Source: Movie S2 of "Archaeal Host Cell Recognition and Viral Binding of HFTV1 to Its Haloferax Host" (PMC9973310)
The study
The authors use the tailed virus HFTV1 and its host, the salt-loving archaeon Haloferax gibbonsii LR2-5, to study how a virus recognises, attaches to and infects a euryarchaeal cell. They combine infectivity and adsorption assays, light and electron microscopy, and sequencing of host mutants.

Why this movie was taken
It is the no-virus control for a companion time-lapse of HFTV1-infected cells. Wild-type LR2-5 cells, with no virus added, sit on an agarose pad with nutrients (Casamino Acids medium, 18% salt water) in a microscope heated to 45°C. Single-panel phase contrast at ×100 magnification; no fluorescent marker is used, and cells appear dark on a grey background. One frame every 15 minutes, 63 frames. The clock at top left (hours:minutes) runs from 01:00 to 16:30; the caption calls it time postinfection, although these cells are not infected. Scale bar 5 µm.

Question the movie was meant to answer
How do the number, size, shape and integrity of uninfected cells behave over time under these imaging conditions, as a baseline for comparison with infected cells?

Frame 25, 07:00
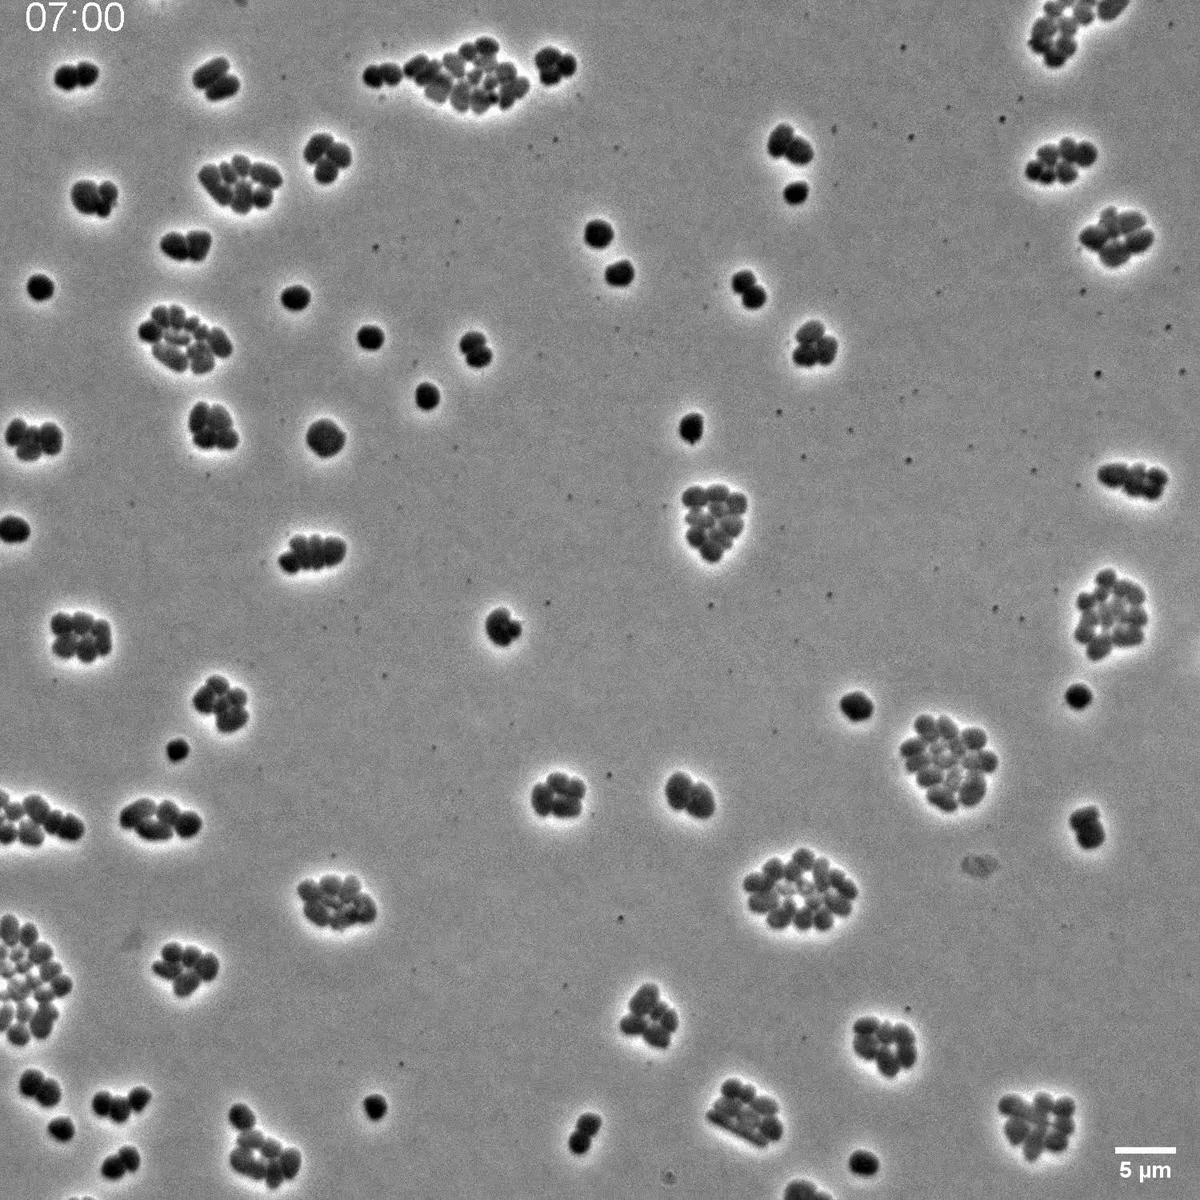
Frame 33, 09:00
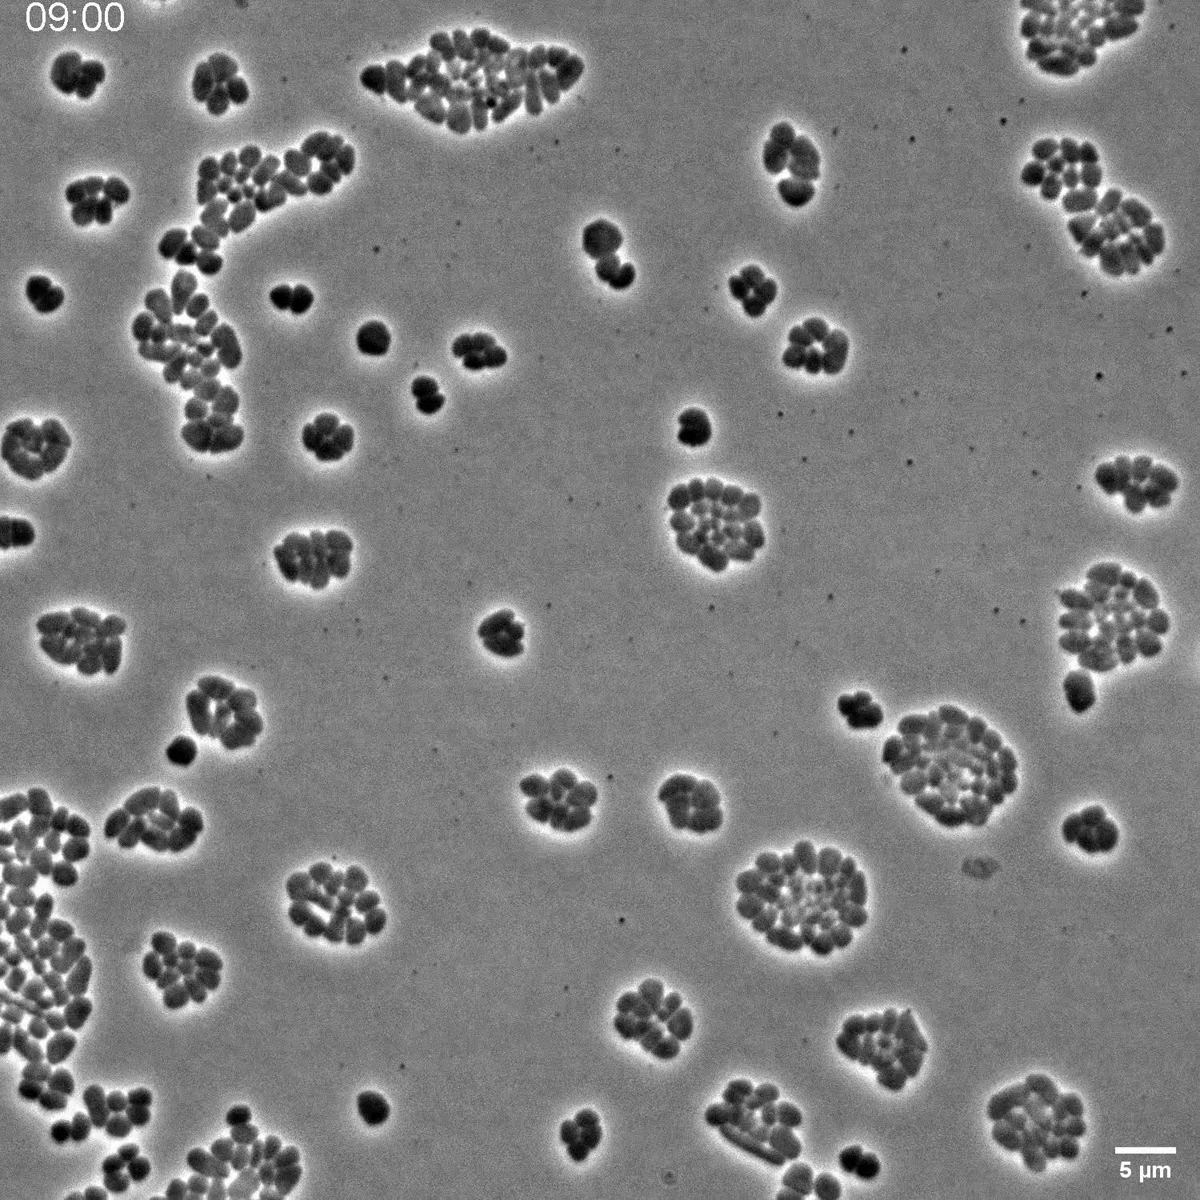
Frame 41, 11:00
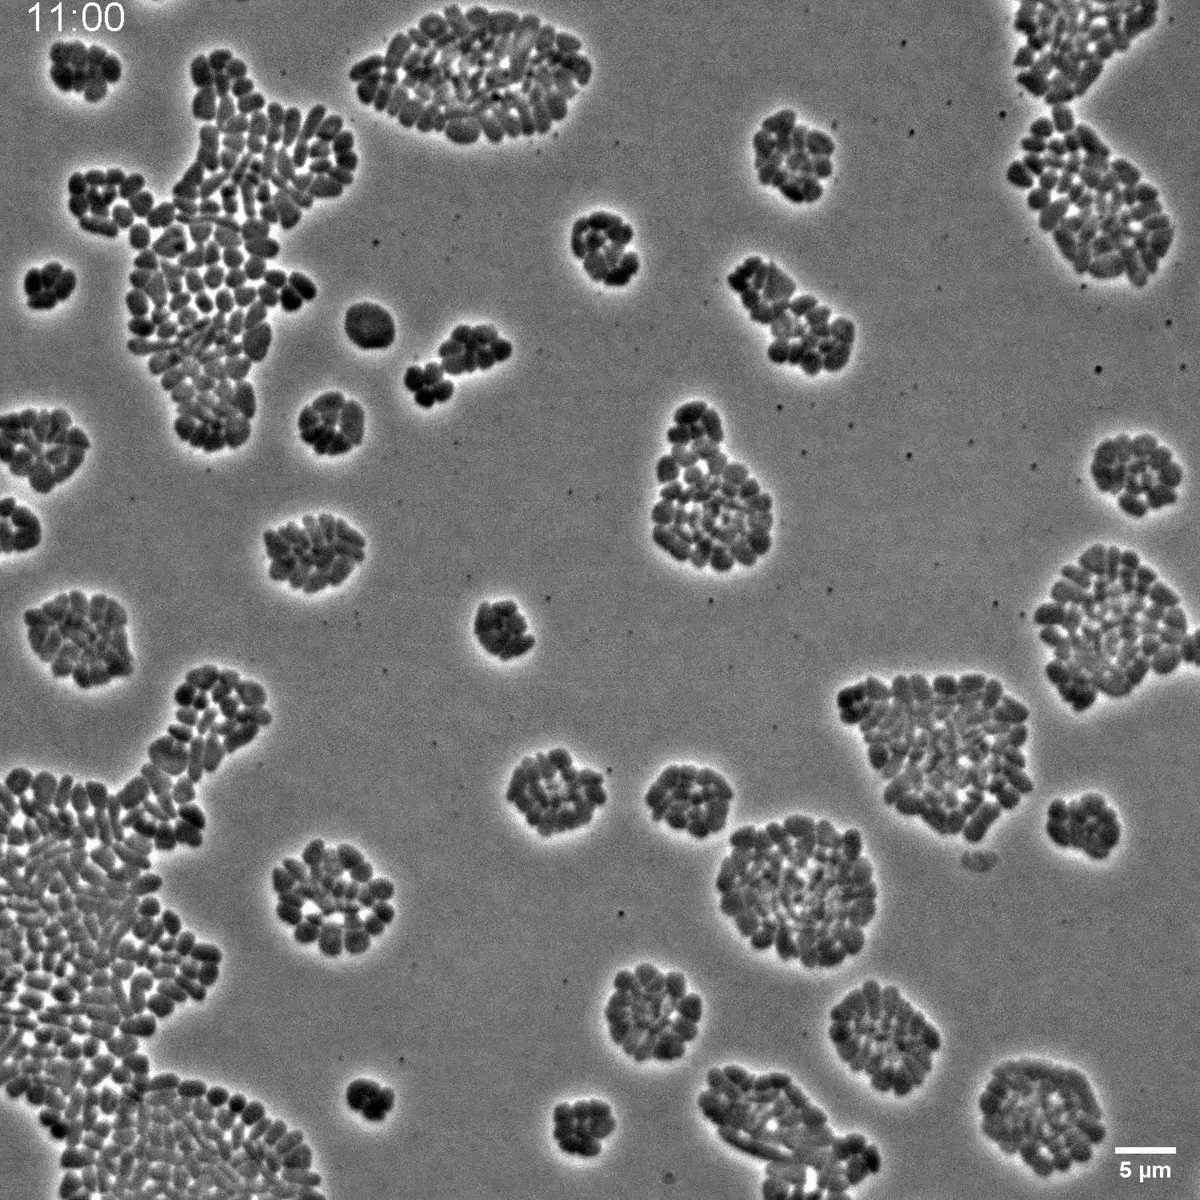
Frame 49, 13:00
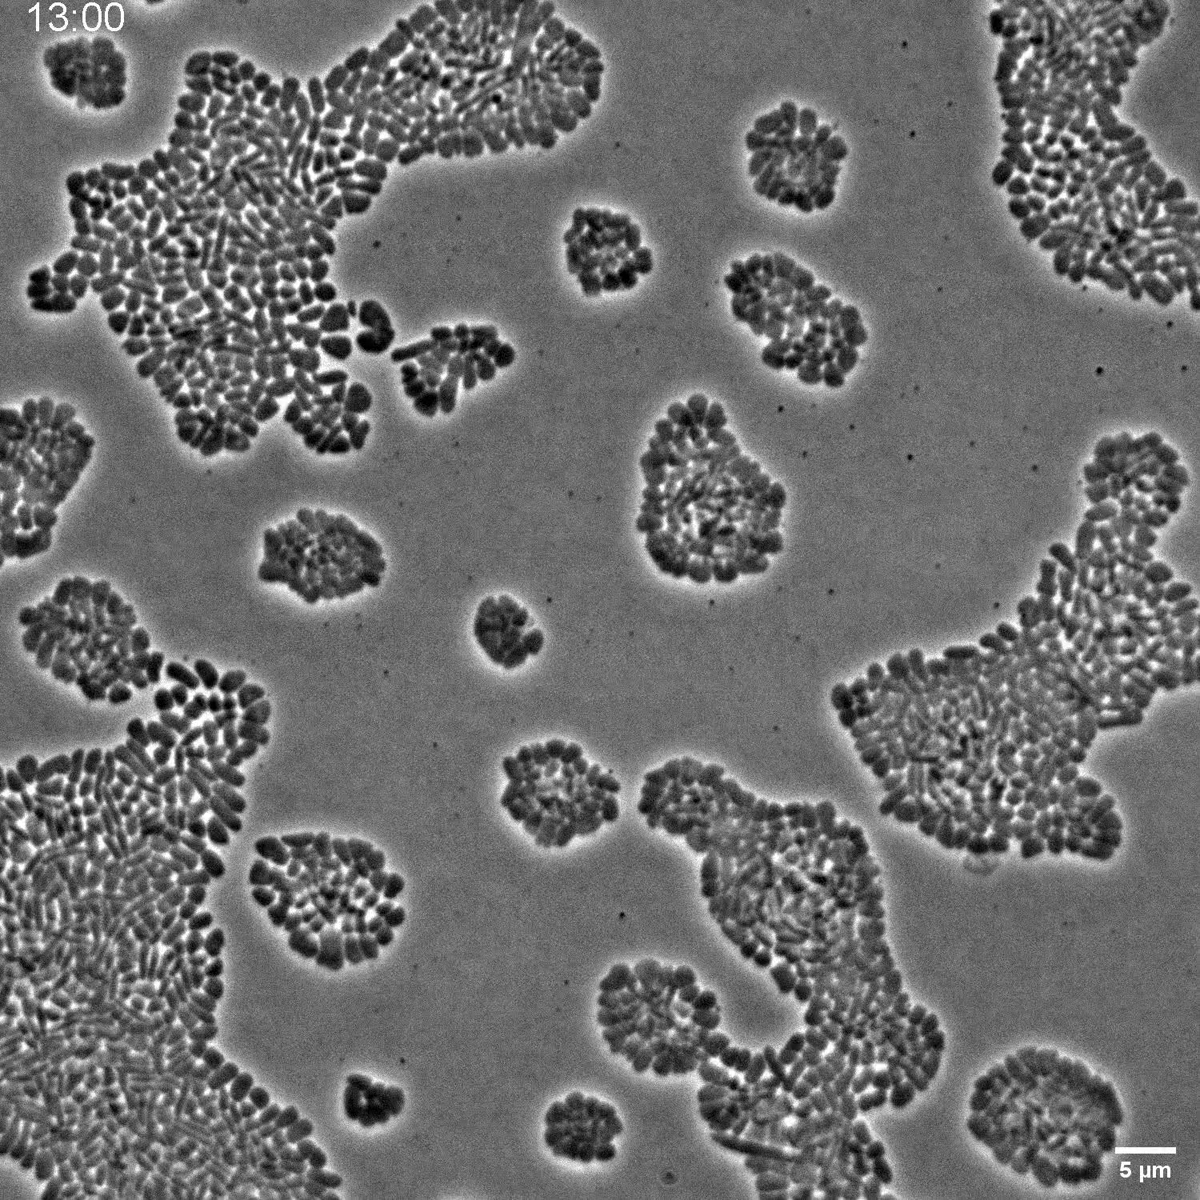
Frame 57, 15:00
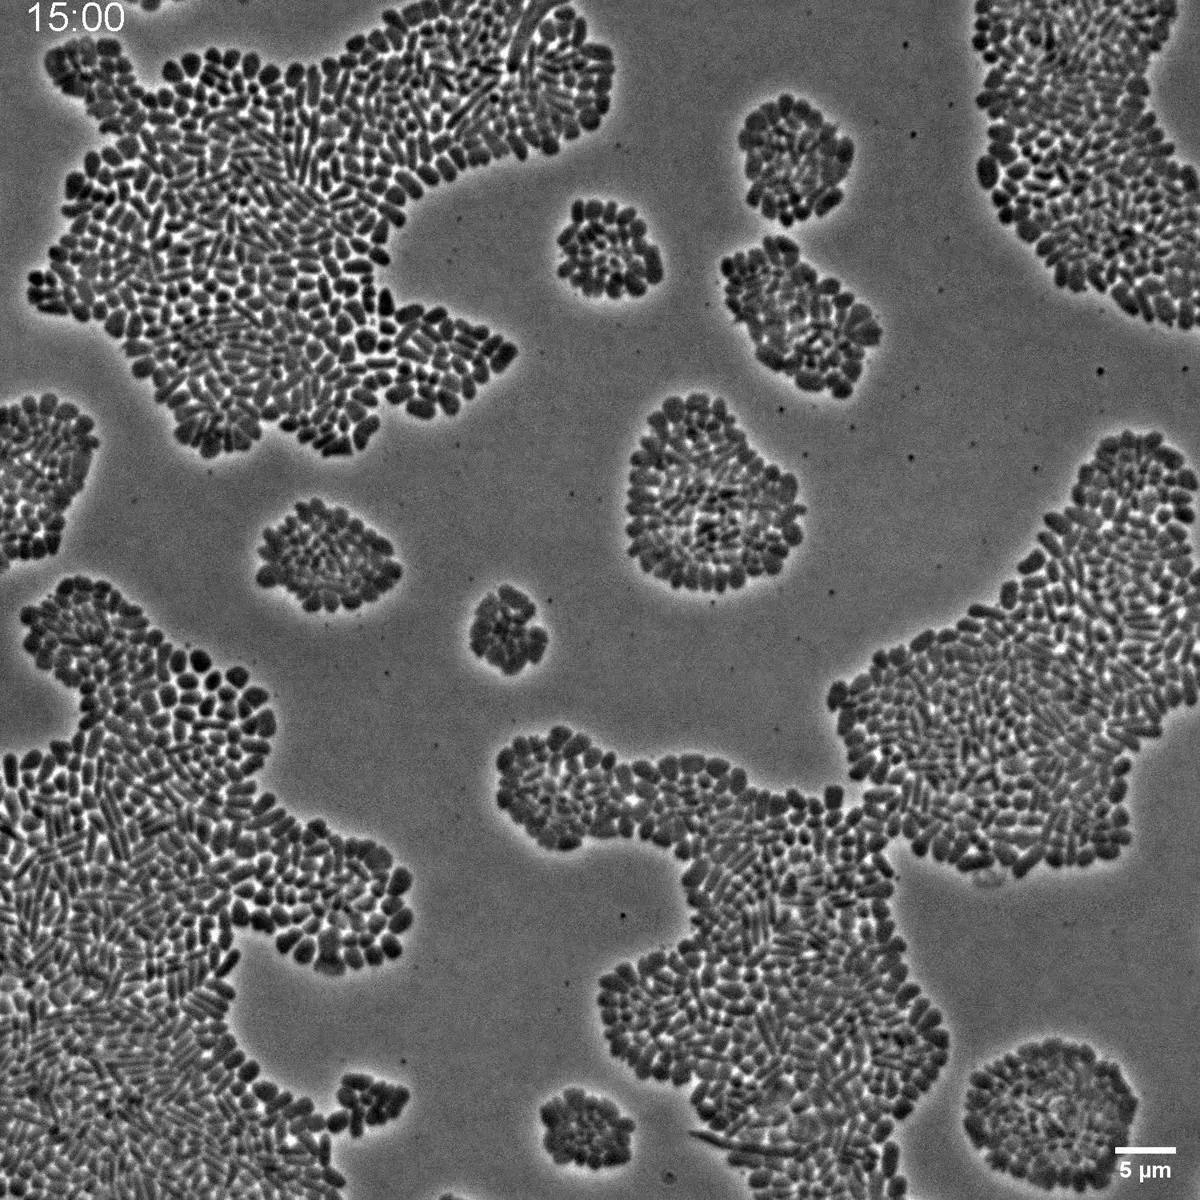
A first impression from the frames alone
Large discs divide from one side, through C or horseshoe shapes, rather than by a symmetric waist. Frames: each disc widens undivided for hours and is then cut by a furrow from one margin, at about 07:30, 09:30 and 12:00. At least two become C-shaped or horseshoe-shaped, and one C-shaped product survives and divides again. Ordinary ovoids and rods in the same field constrict at a waist. Knowledge: haloarchaeal division normally uses FtsZ1 and FtsZ2 at mid-cell. Inference: in a wide disc the machinery may assemble as a partial arc, or the envelope may fold in where it is least supported. A purely mechanical cleft is also possible.

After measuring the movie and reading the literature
Two archaeal discs split from one edge inward
In one film of uninfected salt-loving archaea on an agar pad, 2 of 15 cells followed through their first division were cut by a deep slit running in from one edge, leaving a horseshoe shape for a time, while shallow one-sided notches were common in other cells and did not depend on cell size.

The decisive tests, a division-protein label, height information and frames closer than 15 minutes, cannot be made on this film. The test that could be made, whether one-sided cutting goes with large cells, came out against the claim.

Some lone uninfected Haloferax cells grow under a soft pad for hours before their first division. The first reader saw large discs cut from one edge through horseshoe shapes, unlike the waists of ordinary cells. All three discs do show a one-sided notch, and two of them become horseshoes. The third gains an opposite notch within 30 minutes and becomes four-lobed.

The best case is isolated. It swells to 13.6 µm² with a nearly smooth outline. At 11:45 there are near-equal dents, 0.15 and 0.13 µm. Fifteen minutes later one slit is 1.74 µm deep against 0.05, then 2.26 against 0.04, and by 12:30 the halves are apart. The slit is brighter than background, so it is an open gap. The C-shaped product divides again. A second disc opens a slit at 09:30 beside a neighbour, stays a horseshoe for over an hour, and breaks into several cells.

I measured opposing notches in 15 first divisions; undivided cells gave 0.03 µm noise. Eight of 15 began one-sided, small ovoids included, with no relation to area (Spearman 0.09, p=0.74). At a stricter threshold it is five of 14, and at least four one-sided starts soon gain an opposite notch. Only two of 15 formed slits deeper than 1 µm. Three cells about as large as the second disc did not, so size alone does not explain depth.

What is seen is uneven furrowing in many cells and a deep edge-started cut in two. The cause is untested. An uneven but ordinary division is my first choice, at about 0.45; an unequally closing ring, tension-driven cleavage and, for the second disc, contact with its neighbour remain possible. The dents preceding the slit in the best case favour a ring as much as an arc. Separate cells and imaging faults are effectively excluded.

The nearest paper opened, PMC7617734, reports that pads deform Haloferax and that stiff pads make H. volcanii grow undivided and then cleave without FtsZ; its H. gibbonsii did not form tissue. Only the one-sided slit is left as new, and the key division paper was unreadable. The infected movie is not a fair control. Fig. 2C appears to print the same notched cell and horseshoe without comment. This is a small lead from one field.

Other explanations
1. Tension-driven or FtsZ-independent cleavage of an overgrown cell, as in compressed H. volcanii (about 0.2). For: C breaks into many cells at frames 41-43; G goes from dent to 1.74 µm slit within 15 min. Against: that needs 1.5% agarose or more, H. gibbonsii formed no tissue there, and size at first split here ranges from about 4 to 15 µm².

2. Closed ring seen obliquely, or upper and lower furrows preceding the slit (about 0.2). For: pale centre and two faint dents in G at frames 42-44. Against: no line crosses C or G beforehand by eye.

3. Folding or contact with a neighbour (about 0.1). For: C's slit starts beside its contact point, so this stays open for one of the two deep cases. Against: G is isolated; separation follows.

4. Several cells already separate (about 0.03). Against: smooth outline and no internal line for hours in G.

5. Imaging artefact (below 0.02): the forms persist over frames and yield separate cells.

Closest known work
Nearest opened: PMC7617734. Same: Haloferax under pads grows without dividing and later cleaves, with FtsZ dispensable. Differs: stiffer pads, simultaneous septation, H. gibbonsii did not form tissue. Left as new: only the one-sided, open, horseshoe-forming slit, in 2 of 15 cells.

PMC7439475 (opened): off-centre division in cdrS mutants; asymmetry of position, not of furrow ingression.
PMC8187382 (opened), PMC8406309 (opened), PMC7157517 (opened), PMC10869688 (opened): rings, mid-cell division and disc shapes; no one-sided furrow in the passages returned.
PMC7921747 (opened): LR2-5 changes from rods to plates; division form not described in the passages returned.
PMC8953583 (abstract only): longitudinally dividing bacterium with a discontinuous Z-ring; analogy only.
Not readable: PMC7611241 (Liao 2021); Hamamoto 1988 on a triangular haloarchaeon, seen only as a citation; a paper recalled on division-plane placement in pleomorphic archaea, not found. Any of these may already describe one-sided furrows.

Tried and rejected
The contrast (discs one-sided, ordinary cells symmetric) was tested on 15 first divisions and rejected: 8 of 15 one-sided at onset (5 of 14 at the stricter threshold), no size trend. A size explanation for slit depth is also unsupported: S, K and E are about as large as C without deep slits. Strict-threshold dips in G before frame 44 come from its pale centre. Neighbour contact is rejected for G, not for C. The infected movie fails as a control because its cells do not divide and rarely reach the width.

